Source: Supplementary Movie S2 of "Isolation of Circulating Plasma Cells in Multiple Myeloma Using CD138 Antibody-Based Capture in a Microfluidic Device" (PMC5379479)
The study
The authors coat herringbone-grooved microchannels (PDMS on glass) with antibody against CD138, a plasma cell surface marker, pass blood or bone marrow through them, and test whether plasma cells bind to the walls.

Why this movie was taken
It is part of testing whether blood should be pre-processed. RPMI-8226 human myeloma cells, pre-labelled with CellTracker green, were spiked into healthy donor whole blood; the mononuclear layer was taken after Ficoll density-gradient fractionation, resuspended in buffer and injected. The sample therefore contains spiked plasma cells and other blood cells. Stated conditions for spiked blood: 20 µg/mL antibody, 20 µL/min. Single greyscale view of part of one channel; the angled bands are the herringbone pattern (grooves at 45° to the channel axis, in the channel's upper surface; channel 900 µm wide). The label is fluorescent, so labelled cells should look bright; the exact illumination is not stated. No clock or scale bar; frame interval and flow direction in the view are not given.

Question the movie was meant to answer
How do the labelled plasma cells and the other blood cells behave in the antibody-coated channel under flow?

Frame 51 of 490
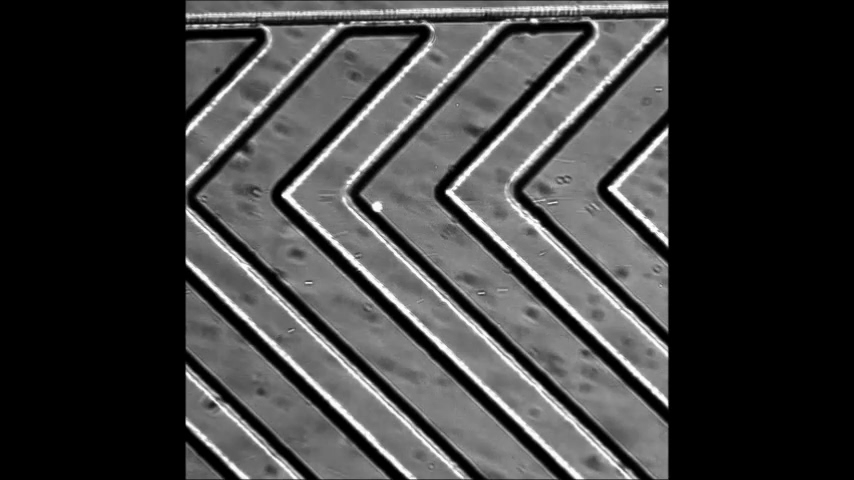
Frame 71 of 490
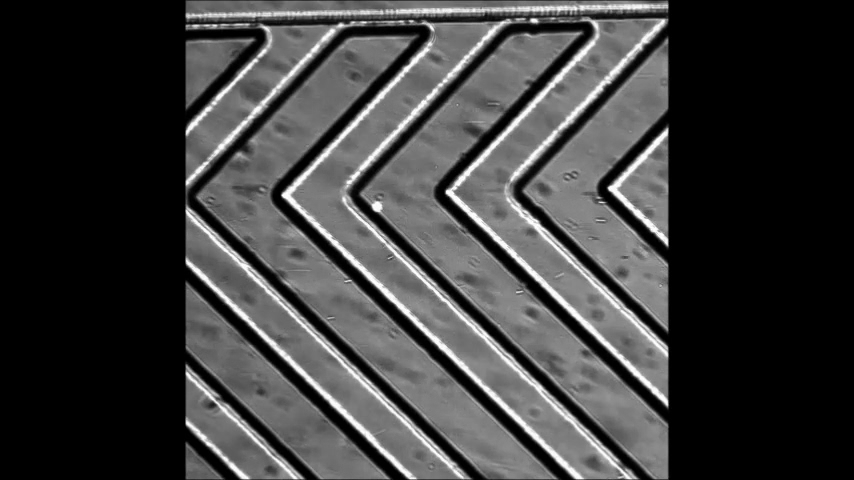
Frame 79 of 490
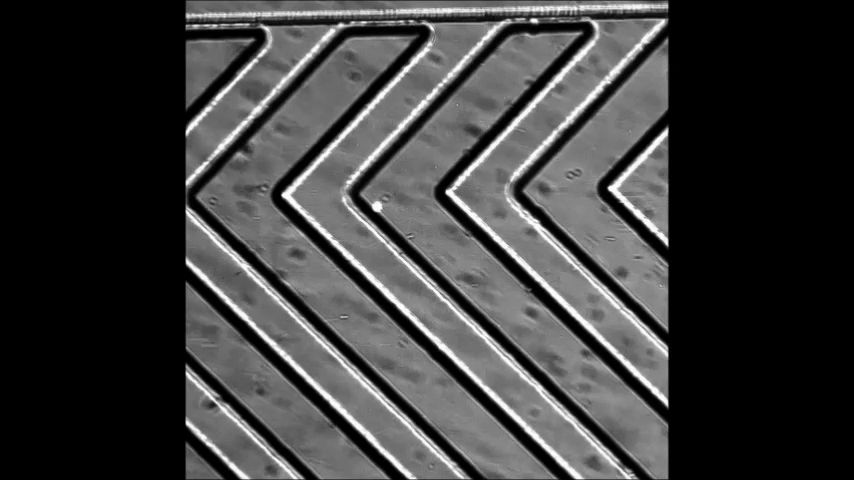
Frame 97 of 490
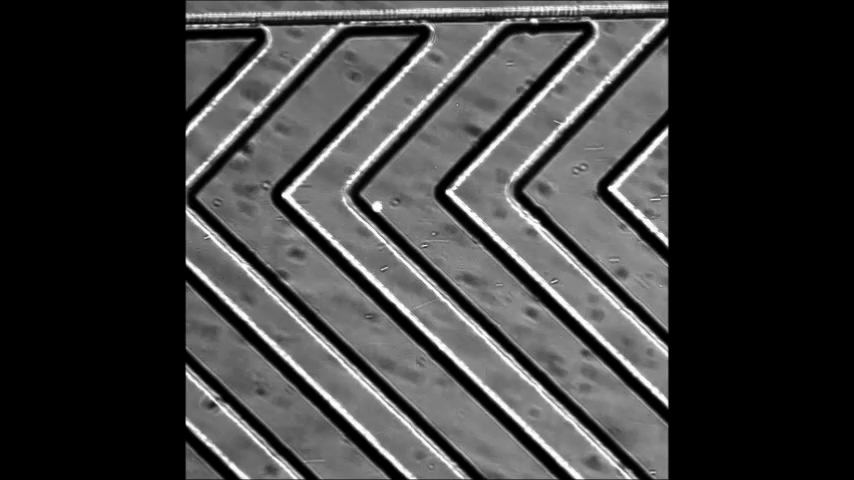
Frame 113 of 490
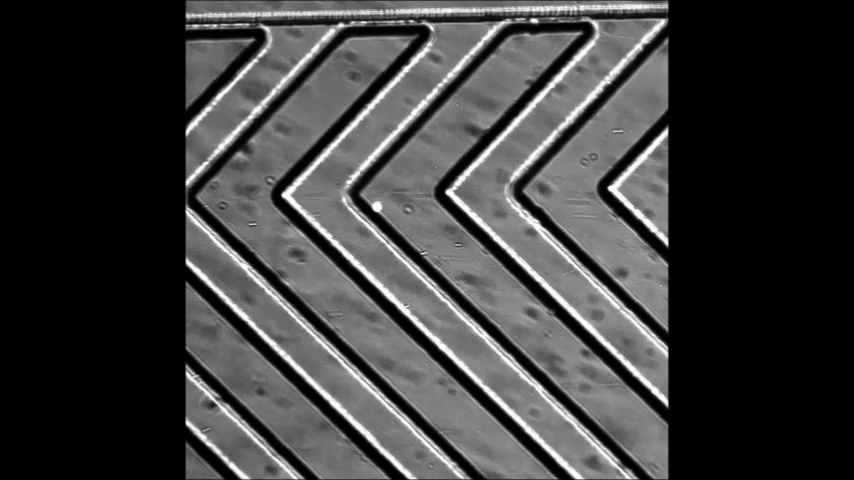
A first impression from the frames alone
Narrow bars pointing along their paths may be wheel-like rolling red cells, not motion-blurred round cells. Seen: many short bars are about as long as a ring-like cell is wide but only a fraction as thick, and they point along their paths. Motion blur lengthens an image along its path but should not make it much narrower. In some of the same frames, wider paired lines appear at about ring-cell spacing (51-56, 70, 113), as a truly blurred ring should look. The two forms together suggest two populations. Established: in shear in a low-viscosity medium, red cells can roll with their symmetry axis along the vorticity direction. Viewed through the channel floor they would look like edge-on bars aligned with the flow. This weakens the earlier argument that edge-on discs had no reason to stay aligned. Inference: red cells that survived Ficoll roll edge-on in the faster layer and lie face-on as rings in slow groove fluid, so orientation would report local shear. The longer, fainter lines can still be blur.

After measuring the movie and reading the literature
Narrow bars are blurred cells, not rolling wheels
The thin bright bars that look like red cells rolling on edge are compact bright spots smeared by the camera exposure: in 132-136 of 138 bar images no body as long as 3 pixels was found, where an edge-on red cell should measure about 4-5.

Three limits first. The decisive experiments, very short exposure and red-cell staining or lysis, cannot be done on this file. A test of whether ordinary ring cells become these bars when smeared went partly against me: six real ring tracks blurred on the computer gave flanks 3.2-6.2 px apart, but centres dimmer than typical bars, and one stayed dark. And length follows displacement only weakly within single tracks (r=0.26). So I claim what makes bars long, not which cells they are.

The first reader saw thin bars along the flow and proposed red cells rolling on edge. The bars are real: cores 1.4 px wide between flanks about 4 px apart, narrower than slow rings at 6-8 px. The file's 490 frames contain 71 different images, which I used for tracking.

Length decides the proposal. A rolling disc keeps its diameter at any speed; a smeared spot is as long as the path it covers while the shutter is open. In 130 well-fitted bar images from 79 tracks clear of groove edges, smear length is 0.51 of the step between images. Of all 138 candidates, only 2-6, depending on the assumed spot width, need a body of 3 px or more. An edge-on red cell should be about 4-5 px by my approximate scale, and simulated 4.5 px bodies, even with sharpening, came back at about 4 px. Bodies of 2 px or less cannot be told from a point. Bars are rare among slow objects, 2 of 66 against 178 of 226 faster ones. One fluorescent plasma cell in Movie S1 also lengthens with displacement, slope 0.43.

Why bars are narrower and brighter than blurred rings is untested. All 85 narrow tracks head along the channel, while 6 of 13 wide tracks follow the grooves, so depth and focus are likely; smaller cells would also serve.

Some bars shrink to dots. Much of this is hiding behind black and white groove edges (52% short there, 17% in the clear), though 14 of 103 clear cases stay unexplained. Two groove cells flip between ring or paired lines and solid disc, out of step, suggesting tumbling, a known red-cell motion (PMC8767062); several other wide cells do not flip clearly.

Figs 1-4, the supplement and the text passages read do not report bars or orientation. The finding is best read as exposure blur.

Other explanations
1. Whole bars as rolling edge-on red cells: about 4%. For: narrow and flow-aligned, rolling is an established mode. Against: missing intrinsic length in 132-136 of 138, few slow bars. The 2-6 exceptions are not individually explained. An edge-on cell whose optics show only a short bright spot would escape this test.
2. Smaller cells or another cell type: compatible with blur; about 35% as main cause of width and brightness difference. Unlabelled, untested.
3. Focus/depth: about 60% as main cause of that difference; supported by headings (85 of 85 against 7 of 13 within 30 degrees), never isolated.
4. Tumbling bars: some bars shrink to dots, 52% (of 44) mostly over groove edges against 17% (of 160) in the clear. Edge occlusion is a major part; 14 of 103 observations far from edges and track ends remain unexplained.
5. Sharpening by the codec: simulated sharpening did not hide a 4.5 px body.

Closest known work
PMC8767062 (passages opened) is nearest to the proposed idea: red cells in shear tumble, flip-flop, roll on edge like a wheel or tank-tread, seen along the flow gradient. Same: the rolling mode invoked. Differs: viscous medium, low shear, single cells followed; no blurred bars.
PMC8433405 (passages opened): sets high-speed imaging with 1 µs exposure against particle streak velocimetry. Same: the contrast between frozen particles and streaks. Differs: inertial migration, no blood sample in a herringbone channel.
PMC9099138 (opened, no passage on streak, exposure or blur): review of blood microflow velocity imaging.
PMC8124391 (abstract only): motion artefacts from eye movement.
Left as new: nothing of biological weight; only the measured blur fraction of this one movie.

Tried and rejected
Half-maximum length alone cannot exclude a body shorter than the blur, so blur-plus-body fits were used and checked with simulations. My earlier wording 'essentially zero length' depended on an assumed spot width and is narrowed to about 2.5 px or less. My earlier use of track 118 alone as the blurred-ring test was selective; all six are now given. Tumbling as the main cause of bar shortening (cells not synchronised, p=0.37) yielded to edge occlusion. Apparent bar-to-ring change in track 99 was a linking error, and 280 starts on a crossing bar. Track 104 mixed bodies. Constant-velocity relinking failed.

